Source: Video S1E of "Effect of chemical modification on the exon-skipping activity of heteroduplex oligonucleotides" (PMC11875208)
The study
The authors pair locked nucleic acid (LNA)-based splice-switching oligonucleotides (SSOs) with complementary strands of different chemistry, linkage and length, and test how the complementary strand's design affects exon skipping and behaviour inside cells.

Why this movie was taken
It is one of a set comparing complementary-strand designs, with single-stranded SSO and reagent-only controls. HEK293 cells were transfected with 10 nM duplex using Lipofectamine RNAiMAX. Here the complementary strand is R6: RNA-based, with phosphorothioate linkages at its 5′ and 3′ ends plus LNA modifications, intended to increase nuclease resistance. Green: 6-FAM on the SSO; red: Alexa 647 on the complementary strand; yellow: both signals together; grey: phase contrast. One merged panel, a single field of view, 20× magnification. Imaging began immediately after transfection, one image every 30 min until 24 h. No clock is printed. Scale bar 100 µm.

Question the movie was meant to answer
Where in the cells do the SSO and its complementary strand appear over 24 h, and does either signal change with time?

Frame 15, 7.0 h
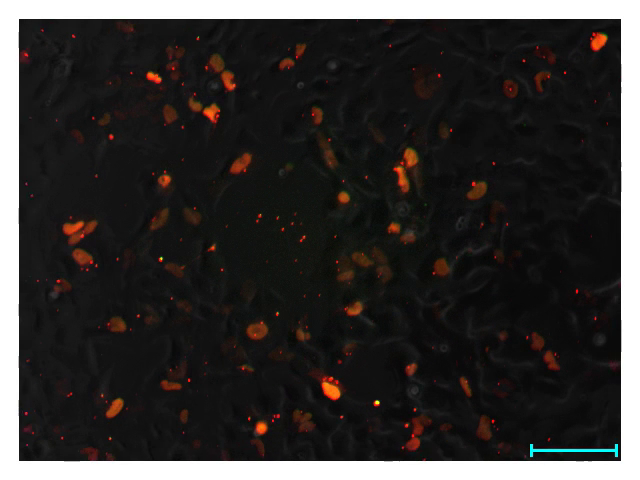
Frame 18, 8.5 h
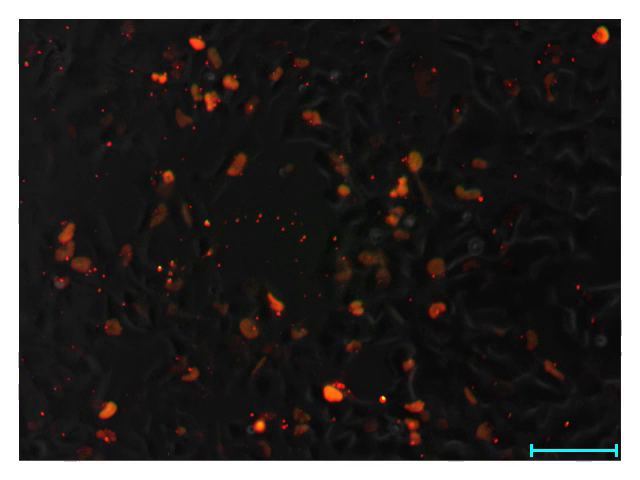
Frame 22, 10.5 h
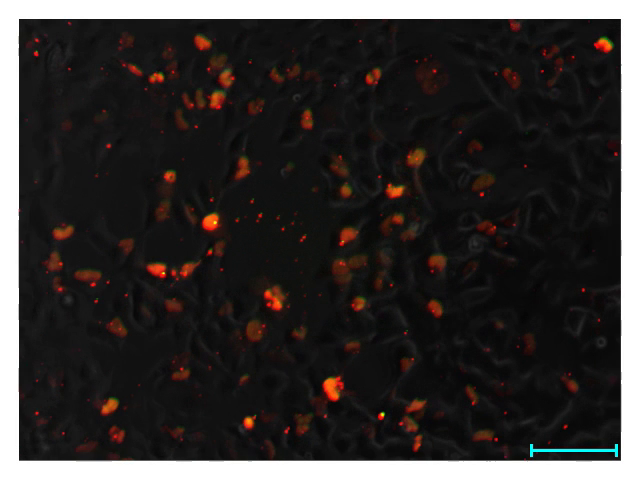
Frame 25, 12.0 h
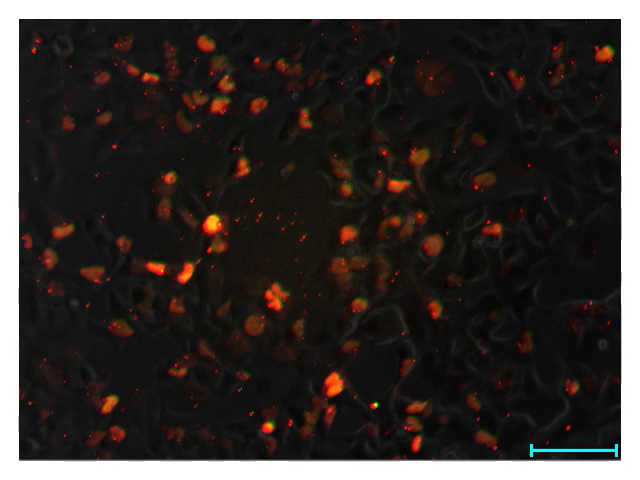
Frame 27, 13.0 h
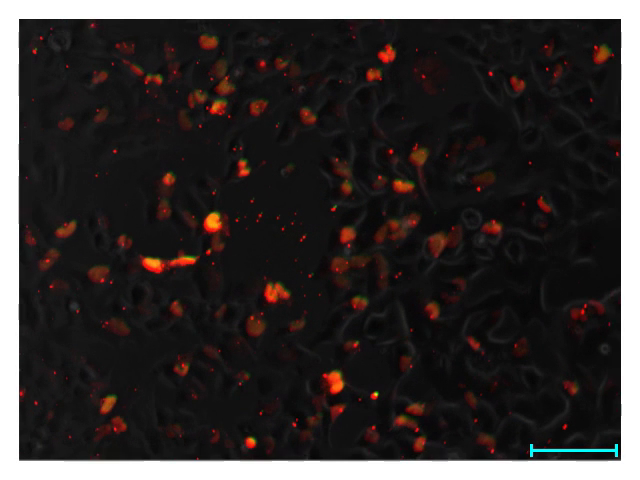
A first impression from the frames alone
SSO-bright puncta may mark carriers about to release: several appear 1-2.5 h before the adjacent nucleus fills or brightens. Seen: a dual-labelled punctum beside the upper-left patch nucleus from 6.0 h precedes its filling at 7.0 h. Puncta left of the patch from 8.0 h precede a nucleus lighting up by 9.0 h. Another, in place from 8.5 h, ends up inside a body that fills by 10.5 h. One appearing on the large nucleus at 21.5 h precedes its brightening by 23.5 h. Most other puncta look complement-dominated. Established: 6-FAM dims in acid. Inference: SSO-bright puncta may be cargo that has not acidified or sits in damaged, leaking endosomes, so the strand ratio of a single carrier could forecast escape. The puncta remain visible afterwards, suggesting partial release. There are few cases, and they were picked after the event.

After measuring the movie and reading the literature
SSO-bright dots often precede nuclear filling
In three of five films of labelled splice-switching drug, dots bright for the drug strand were followed within 2.5 hours by a nearby nucleus lighting up more often (35 of 141) than equally red, drug-dim dots (29 of 583), but not significantly at that brightness cut in the film first examined, and age, size and cell contact are not separated.

When a lipid complex carrying a splice-switching oligonucleotide (SSO) escapes from an endosome, the strand floods the nucleus. Does the carrier show in advance that it will do so? The first reader picked four instances in the R6 film.

What speaks against it first. At a fixed green cut R6 shows no significant difference: 5 of 22 SSO-bright dots were followed by a nuclear fill, against 19 of 168 equally red dim ones. Strictly isolated new arrivals do not differ either (9/54 vs 11/122 pooled, p=0.20). Most bright dots never discharge in the record. Nothing here measures pH or membrane damage, so the proposed cause is untested.

What is there. All four R6 sequences are real, and the dots are bright in both dyes rather than SSO-dominated. Scoring every isolated dot against automatically detected fills, R2, R4 and R5 show the association: 11/57 vs 9/236, 12/40 vs 4/143, 18/48 vs 9/212. It survives calling fills on red alone (35/141 vs 29/583 over the three), dropping static dots and any green cut from 20 to 60. Without a cut, permuting green among dots of similar red and time gives p of 0.011 or less in all five films, R6 included, although Wing fails at high cuts. Moving the dots 30 pixels removes the effect. Galleries show a lone bright dot, then a nucleus filled within one interval, often with a red dot left behind.

Why? Bright dots are younger and lie on more textured, probably cell-covered ground; green fades to 0.18-0.54 in long-lived dots while red largely holds; brighter dots precede brighter fills in both colours. So the favoured account is plain: large, fresh, cell-contacting complexes burst, and they have not yet lost their green. With age and texture in single-film models, green still predicts in R4, R5 and barely R6, but not in Wing or R2, and dots that stay bright do not clearly outdo those that fade at equal age and red (OR 1.86, CI 0.89-4.08).

The source-paper passages, Figs 3-4 and S2-S3 do not analyse this. The nearest opened paper, PMC7933600, shows dye changes in heteroduplex vesicles at the moment of early-endosome release; PMC4482072 shows lingering lipoplexes changing colour ratio without release. What is left as new is the matched count. Minute-scale imaging with a pH-insensitive SSO dye and galectin-9 would separate freshness from acidity.

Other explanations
1) SSO brightness forecasts escape independently of size, age and contact (unacidified or already leaky carrier), about 15%. For: log-green predictive with red, time and age pooled (1.07, 0.86-1.32) and in 3 of 5 single-film models with texture. Against: within once-bright lineages, still-bright vs faded frames at matched age and red give OR 1.86, CI 0.89-4.08; strict new arrivals p=0.20; the tests that would decide (pH-insensitive SSO dye, galectin-9, minute-scale 3D) cannot be run here.
2) Dose: green is a better size measure because red nears display saturation; about 30% as main cause, overlapping with the favoured account. For: dose correlation. Against: red peak and flux are in the model, but red is compressed.
3) Cell contact: dim dots are off-cell. For: texture difference, static bright dots 0/7 in R6. Against: dropping static dots leaves pooled OR 3.1. Texture is only a proxy; nuclei are not stained in the films.
4) Artefact: misregistration, a growing dot called a fill, or a regional effect; under 5%. Registration corrected, fills at least 80-100 px and nucleus-shaped in galleries, 30-px placebo near baseline.
5) Selection after the event explains much of the first reader's confidence in R6, but not R2, R4 and R5.

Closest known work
Nearest: PMC7933600 (opened as passages), dual-labelled heteroduplex oligonucleotide imaged every 30 s; a vesicle shows a sudden rise of complementary-strand dye and a transient rise of antisense dye almost simultaneously with release and nuclear transport, from RAB5A early endosomes. Same: single-vesicle optical change tied to escape and nuclear filling. Differs: the change is at release and uses a FRET pair; no comparison with matched non-releasing vesicles in what I read.
PMC4482072 (opened as passages): dual-labelled siRNA lipoplexes; about 30 min after uptake of a large lipoplex siRNA spreads; carriers dwelling without release lose their red/green ratio. Same idea of fresh versus lingering carriers; differs: FRET integrity, no matched forecast.
PMC9968291 (opened as passages): galectin-9 arrives seconds before release, against leaks lasting hours.
PMC12217163 and PMC7156650 seen as abstracts only.
Left as new: the red-matched count that SSO-bright carriers precede filling more often, in three heteroduplex designs at a fixed cut.

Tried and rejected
Ratio-based SSO-bright class (G/R>0.5, green>40): no enrichment in R6 (de novo fills 0.011 observed vs 0.060 expected within 12 px), and it excluded most named cases; replaced by absolute green at matched red. The green cut was therefore chosen after seeing R6; sweep and cutoff-free test added. R6 track classes: bright 7/27 filled, red-matched dim 12/48, intermediate 9/23, no difference. Phase-correlation registration locked to 2-px steps, replaced. Within-lineage test inconclusive. No SSO-selective loss at release: nearby maximum green 69 to 51, red 161 to 118, n=58, confounded by the filled body. In checks, several variants of one test on the same five films are not independent; no multiplicity correction. Checks gave no output.

